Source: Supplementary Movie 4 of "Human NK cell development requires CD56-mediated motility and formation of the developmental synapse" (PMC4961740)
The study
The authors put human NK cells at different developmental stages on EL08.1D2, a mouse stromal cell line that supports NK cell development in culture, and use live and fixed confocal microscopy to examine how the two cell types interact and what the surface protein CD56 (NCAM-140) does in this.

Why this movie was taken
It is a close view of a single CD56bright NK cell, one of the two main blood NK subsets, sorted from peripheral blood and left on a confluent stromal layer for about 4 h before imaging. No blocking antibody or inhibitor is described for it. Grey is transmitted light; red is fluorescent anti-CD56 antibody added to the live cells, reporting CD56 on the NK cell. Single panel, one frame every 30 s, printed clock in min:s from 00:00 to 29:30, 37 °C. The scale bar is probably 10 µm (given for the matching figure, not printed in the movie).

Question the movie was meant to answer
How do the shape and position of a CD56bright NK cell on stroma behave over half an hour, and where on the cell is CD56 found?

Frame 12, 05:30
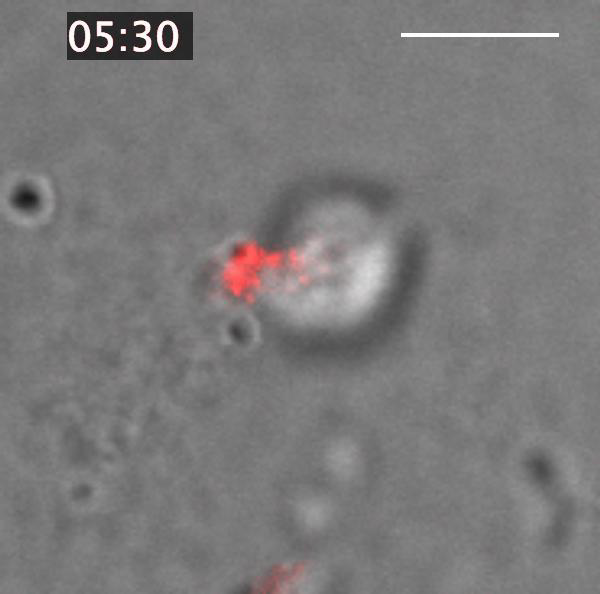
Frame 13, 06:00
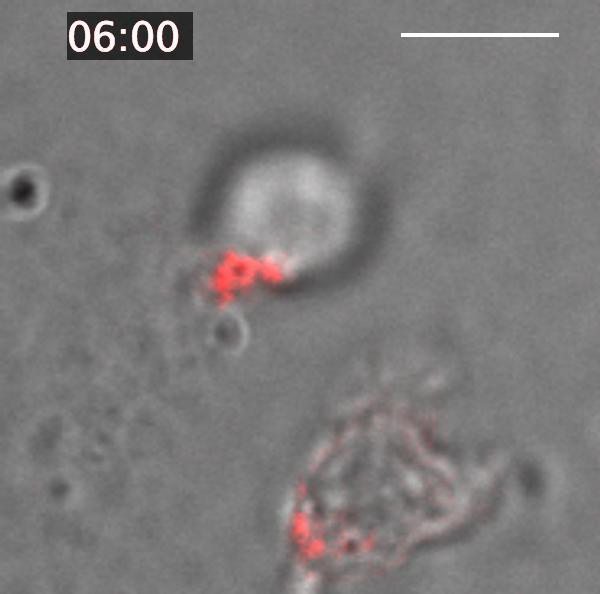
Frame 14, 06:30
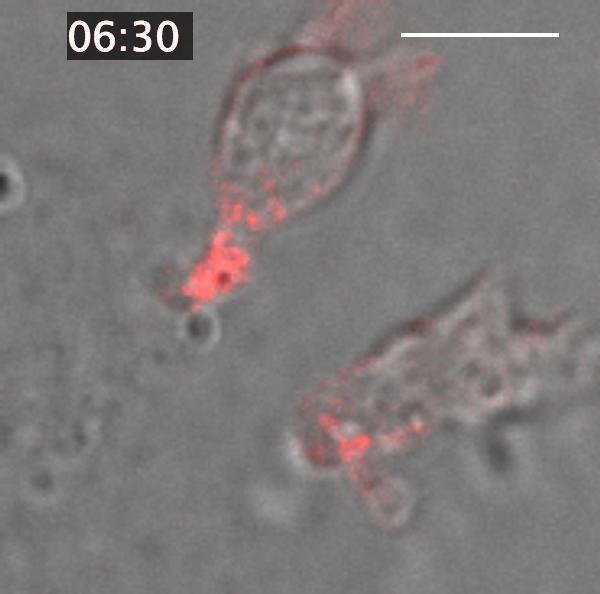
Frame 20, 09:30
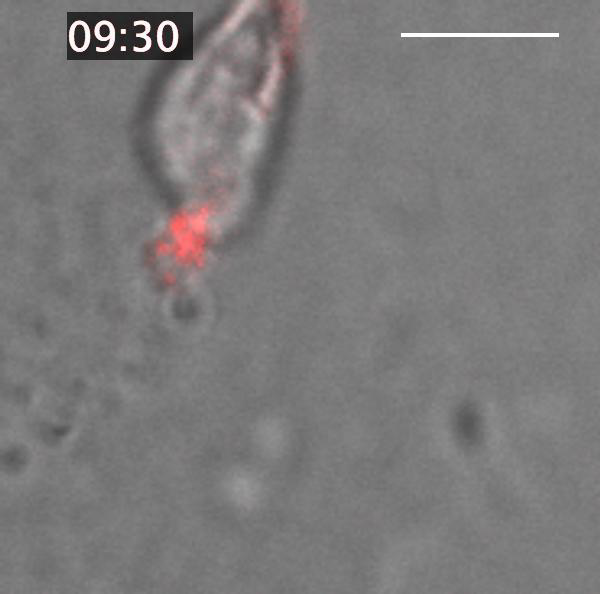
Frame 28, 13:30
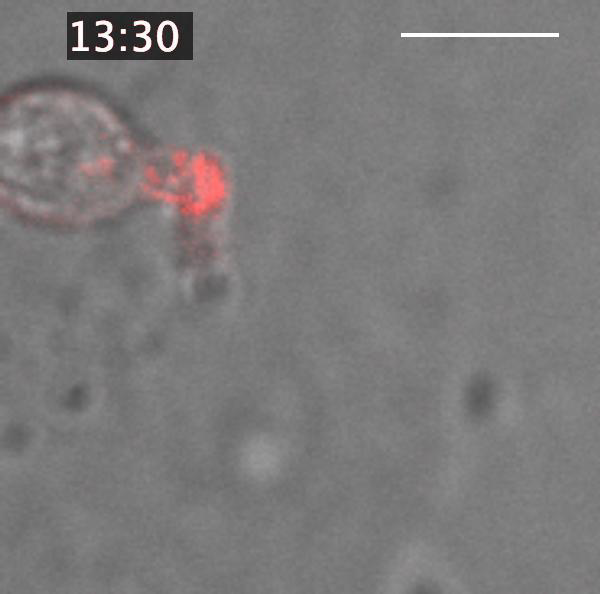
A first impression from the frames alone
Grey, CD56-poor end knob beyond the dense CD56, possibly inserted into or under the stroma or closed to antibody. Seen: a faint lobe lies beyond the dense CD56 at 05:30-06:30, when the granule is still fairly sharp. A similar dim knob recurs at 13:30, 14:00, 16:00, 18:00, 20:00-22:30 and 26:00-27:00, with CD56 at an elbow or along the stalk instead. Inference: the holding point and the CD56 cluster may be separate domains, with other adhesion receptors at the tip. Alternatively the tip is wedged between or below stromal cells, which would put it out of focus and could also exclude the live-added antibody from a tight contact. Focus is a strong rival: at 28:30 rear CD56 falls for one frame while the knob is blurred.

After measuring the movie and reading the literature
Dim tip below the bright CD56 cluster
In this one tethered natural killer cell the grey end of the stalk has about a tenth of the CD56 signal of the cluster beside it, but it stains roughly like the cell's other membrane and late in the movie a tip is full of CD56, so a single optical slice does not show a separate CD56-free holding point.

The deciding test, a z-stack with a membrane dye, cannot be run on this movie, and two indirect tests of the focus explanation came out null: the tip/cluster CD56 ratio follows neither granule sharpness nor the tip's own texture. So I name a leading explanation, not a proven one.

What is seen, in one natural killer cell: a grey lobe lies beyond the dense CD56, with 0.30 or less of its red in 8 of 8 frames measured early and 15 of 16 later, but only 3 of 7 at the end. I placed these regions by hand. The lobe is stained: its red is about 1.4 times that of the flat free membrane in the median frame, yet lower than it in 9 of 22 frames. "CD56-poor" therefore holds against the cluster, not clearly against ordinary membrane. At frames 59-60 a tip is full of red, so if it is the same tip it is not permanently CD56-poor.

It may not be one structure. A small patch sits at one offset from the granule in 16 of 16 frames through frame 17; a larger blurred body appears elsewhere later. The early one may be stroma. I withdraw the claim that the end stays put while CD56 moves: over the whole period their scatter is nearly equal, 1.42 and 1.64 µm, and only in frames 31-47 is the tip steadier, 0.82 against 1.30.

The focal plane does drift: granule edges lose almost two thirds of their sharpness, and the later tip is nearly textureless while the stalk is not. Strongly lifted cell bodies lose most membrane red while transmitted light still shows them, in 10 of 12 frames. A stalk sloping out of the slice, plus patchy CD56, would explain the later frames. It does not explain the sharp early ones.

Other movies give 0 repeats in 2 with CD56. One NK92 cell has a similar knob in shape only. In the paper, Fig 3a top and Supplementary Fig 6B show CD56 at the tip on stroma, the latter under stromal NCAM overlap; Fig 3a bottom, without stroma, leans the other way. Fig 2a prints the dim end without comment. Antibody exclusion, known at NK cytolytic synapses, and insertion into the stroma are untested here.

I hold the slice explanation at about 50%, a real low-CD56 foot at 13-20%, with the early lobe being stroma as an open alternative. The claim covers this cell only.

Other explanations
1) A real uropod-tip zone with less CD56 (about 20%). For: sharp-frame lobe; no relation to focus measures; Fig 3a bottom (no stroma, 1 cell shown) has CD62L and F-actin at the tip with CD56 puncta at the neck. Against: 2 of 2 printed CD56 close-ups on stroma that I could judge (Fig 3a top, Suppl. Fig 6B) have CD56 at the tip; red tip at 59-60.
2) Early lobe is stroma or debris rather than NK cell (about 20%, for frames 2-17 only). For: constant place in 16 of 16 frames; different place from the late body. Against: red there reaches 33 in some frames; it disappears later, though defocus could do that.
3) Tip under or in stroma, or closed to antibody (about 7%). For: IgG exclusion at NK cytolytic synapses; tip red below free membrane in 9 of 22 frames through 47; antibody here was added only after about 4 h. Against: tip is above zero in all 31 frames; Suppl. Fig 6B shows stromal NCAM overlapping a red tip, but those cells were labelled before contact, so it tests insertion and CD56 presence, not antibody access. Insertion is untestable in one slice.
4) Merge or video artefact (about 3%): no repeated frames, background near zero.

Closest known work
Nearest: PMC4961740 (source, opened) - same cell and contact; reports CD56, CD62L and F-actin at a possibly uropod-derived contact. Left as new: only a possible lower-CD56 end beyond the cluster, unproved. PMC7358009 (opened, passages): CD56 in the NK uropod and partly at the lytic synapse; no tip/neck split seen. PMC4248232 (opened, passages): IgG is excluded at the NK-target synapse; different contact. PMC3619129 (opened, passages): T-cell uropod caps, ERM and flotillin partly colocalise; no CD56. PMC13564093 (opened, passages): CXCR4 and NK-stroma adhesion; cites the contact as CD56- and actin-rich. PMC3656870 (abstract only): alpha4beta1-anchored monocyte tethers.

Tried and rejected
Against my reading: ratio vs granule sharpness rho -0.05; vs tip texture rho 0.22, p 0.31; tip darkness vs ratio rho -0.23, p 0.28. Axis-profile gap correlates with sharpness (-0.57) but equally with time (+0.59), and the two are confounded at -0.94. Lifted-body control is not clean: with a looser 1,000 px cut-off the median red is 5.4 over 25 frames, some as high as 13.8. Free membrane reference is a thresholded median (smoothed red above 3) and may include other cells, so it is rough. Granule tracking is weak at 38-41 (contrast 3-15). Movie 7 (file s8): red-free body beyond the CD56 cap looks like a separate cell or debris, not a repeat; its cell is printed as anti-CD56 in Fig 7a, so Movie 7/8 labels seem swapped. KO movie (Movie 6): no tethered stalk cell noticed in 9 sampled frames, so need for CD56 untested.

